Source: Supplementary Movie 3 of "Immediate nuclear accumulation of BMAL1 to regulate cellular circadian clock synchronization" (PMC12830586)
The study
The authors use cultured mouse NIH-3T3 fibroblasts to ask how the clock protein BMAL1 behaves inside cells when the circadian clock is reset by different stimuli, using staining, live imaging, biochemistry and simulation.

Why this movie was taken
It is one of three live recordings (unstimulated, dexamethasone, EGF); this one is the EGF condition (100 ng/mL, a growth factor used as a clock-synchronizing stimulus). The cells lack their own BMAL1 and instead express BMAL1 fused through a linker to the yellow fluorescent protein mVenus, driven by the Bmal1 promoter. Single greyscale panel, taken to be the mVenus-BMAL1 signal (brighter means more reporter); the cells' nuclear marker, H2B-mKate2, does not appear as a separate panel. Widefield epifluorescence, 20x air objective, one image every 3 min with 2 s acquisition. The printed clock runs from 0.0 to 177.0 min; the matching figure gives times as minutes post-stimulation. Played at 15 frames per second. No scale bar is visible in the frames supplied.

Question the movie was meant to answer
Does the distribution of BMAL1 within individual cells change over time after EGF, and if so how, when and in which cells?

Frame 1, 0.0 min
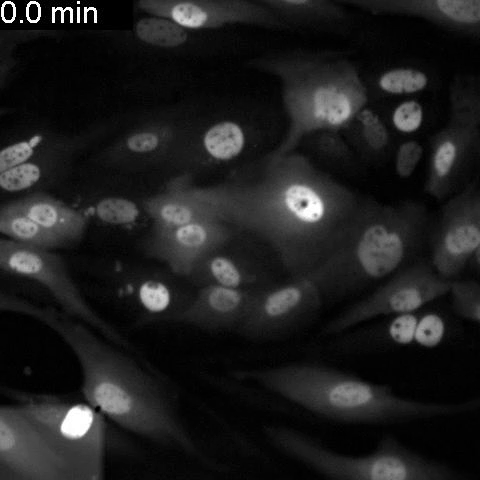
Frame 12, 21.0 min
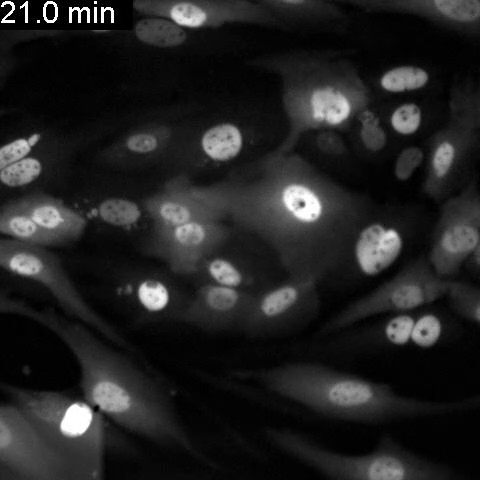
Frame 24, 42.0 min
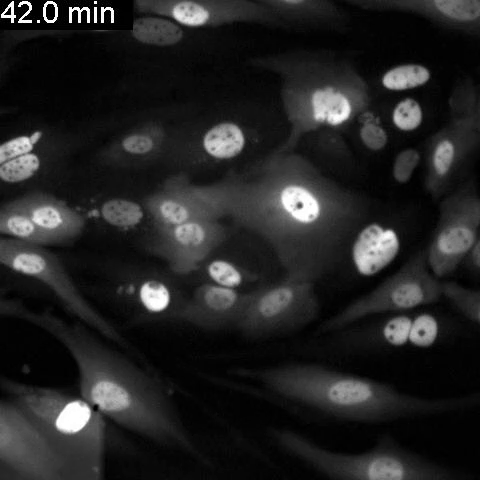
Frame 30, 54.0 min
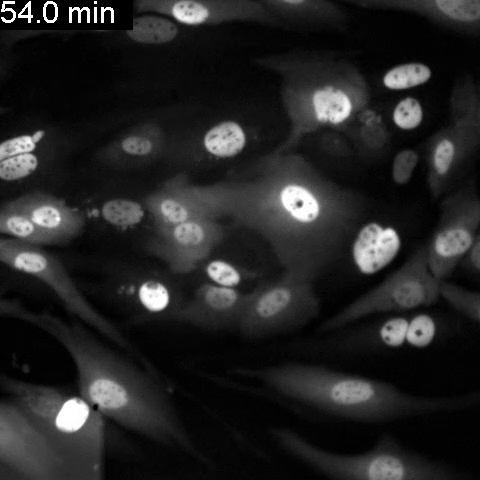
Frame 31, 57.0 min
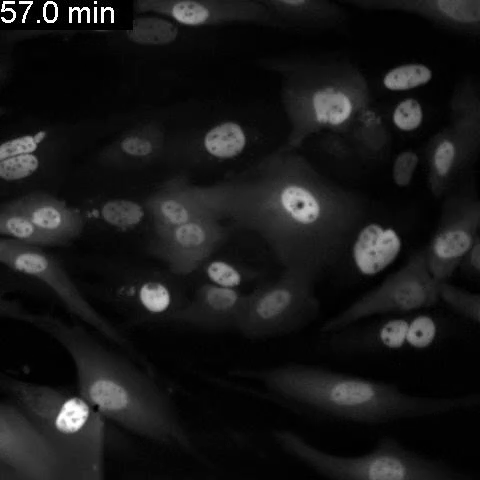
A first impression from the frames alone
One cell makes a one-way switch to strong nuclear BMAL1 retention and never exports. Seen: nuclear signal roughly doubles between 0 and about 33 min as the faint cytoplasm dims, stays high through the events in neighbouring cells, and gains a little more late. No drop occurs in three hours, unlike in the sawtooth cells. Inference: this may be an EGF-responsive latch, for example CLOCK binding or a lasting modification, or simply the refilling phase of a slow cycle whose exit happened before the recording. The nucleus is unusually large and notched, so extra DNA or more binding sites could contribute.

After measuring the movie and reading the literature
Clock protein fills one nucleus, perhaps before EGF
In one of 32 measurable fibroblast nuclei the clock protein BMAL1 clearly moves in from the cytoplasm within about 40 minutes and stays to the end of the recording, but this is the example cell the paper itself arrows, and signs of handling at 57 minutes leave open whether it filled before EGF was added.

First, what could not be tested: whether this nucleus would ever release BMAL1, what holds it there, its DNA content, and when EGF was added. None can be answered from these files.

The cell and its change are real. BMAL1 reporter in the lobed nucleus rises from 88 to about 195 grey levels in 51 min while the same cell's cytoplasm falls from 22-23 to about 10. The field brightens about 16% meanwhile; corrected, the nucleus gains about 1.7-fold. The corrected whole-cell total hardly changes as the nuclear share climbs from 0.50 to 0.78: the protein moved. It then stays high to 177 min with sags of about 7%. The late gain is not robust, and the fall at 57 min is field-wide. Only 1 of 32 measurable nuclei does this, and none of 72 in the other two movies fills as fast.

A switch is not needed. BMAL1 shuttles and is long-lived in fibroblasts. If import outruns export and stays ahead, the nucleus fills until the cytoplasm is nearly empty, then holds. 'Never exports' is one cell over three hours.

The finding is in the source paper: this nucleus is arrowed in Fig. 3b and bright at 30, 60 and 120 min; Supplementary Fig. 7c shows a small tail of strong EGF responders.

The timing is a loose end. All nuclei jump together into the 57 min image in both stimulated movies and not in the unstimulated one, and the EGF field dims by a third there. The Dex panels of Fig. 3b match Movie 2 only if zero lies near 57-60 min. If EGF too was added then, this nucleus had already filled, meeting the first reader's own refutation. Against this, the EGF panels follow the movie clock from zero, no baseline is described, and my population tests do not decide: other EGF cells show no median shift from 0 to 30 min (14 of 26 up) and a weak rise after 57 min (20 of 26 up by 112 min, p 0.023), but the unstimulated movie also rises briefly after 57 min (18 of 22), and no burst of large rises follows (2 of 31 against 3 of 30). I hold this at about even.

Verdict: observation confirmed in one cell; EGF latch unsupported; rise and persistence already pictured by the authors. The acquisition log would settle time zero.

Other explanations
Trigger and mechanism rivals overlap, so these do not sum to one.
1. One-way EGF latch. For: fast, large, sustained. Against: 1 of 32 nuclei; plateau reached before the 57 min disturbance; reversibility untested. About 0.07.
2. EGF response at movie time 0, sustained but no latch. For: Fig. 3b label and arrow; pooled data rise within 30 min. Against: the 57 min evidence; in this movie 25 of 26 other cells aside, the median nuclear fraction does not move from 0 to 30 min (14 of 26 up, p 0.52). About 0.45 including any variant with EGF at 0.
3. Refilling limb of a slow cycle whose exit preceded the movie. For: a Dex-movie nucleus empties in about 20 min and refills over 2 h. Against: no second exit in 177 min, and this fill is much faster. About 0.35; fits either trigger.
4. Drift, focus, bleaching or saturation. The 16% drift is real but too small; cytoplasm falls as nucleus rises. About 0.03.
5. New synthesis. Corrected total is flat. About 0.03.
6. Large notched nucleus holding more DNA or binding sites. Large size is seen (about 1,400-1,700 px; most others roughly 400-1,100). Two unstimulated nuclei of about 1,400 px stayed flat (1.09 and 0.95 at 33 min). Untested: no H2B channel.

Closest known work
PMC12830586 (opened; source): nearest. Same cell, same rise, attributed to EGF; no latch claim, no comment on the 57 min step. It cites an earlier study (its ref. 9, not opened) with fast entry after serum but none after EGF. What is left as new is only the question about time zero.
PMC7217492 (opened): Venus::BMAL1 knock-in; FLIP shows shuttling, protein half-life about 8 h in fibroblasts, varied single-cell dynamics. Same: shuttling and a long-lived pool. Differs: endogenous protein, no EGF, no minute-scale filling in the passages read.
Abstracts only: PMC4642984 (CK2 phosphorylation of BMAL1 Ser90), PMC6347605 (RAE1/NUP98 and shuttling), PMC5013695 (insulin, Akt Ser42, nuclear exclusion; opposite direction), PMC13325521 (RelB: oscillating, prolonged, transient cells), PMC6411215 (AID nuclear pulses).

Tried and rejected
Brightness drift as the cause: correction leaves about 1.7x. Synthesis: total flat. Focus: sharpness does not fall. Drop at 57 min: field-wide. Late gain: not robust. Rises of at least 1.3x in 30 min, windows 0-54, 57-111, 120-174 min: EGF 1, 2, 0 of 31; unstimulated 2, 3, 2 of 30; Dex 2, 4, 6 of 42, some from edge cells: no EGF effect visible in single-cell events, before or after 57 min. Nuclear-fraction test: indecisive for EGF; in Dex the change after 57 min is a fall, opposite to the paper's pooled result, and may partly reflect handling. Ring cytoplasm is affected by display clipping and neighbours. Masks of the lobed nucleus broke up before 30 min, so a fixed disc was used. Figure panels were matched by eye because figure files are not readable in the sandbox.

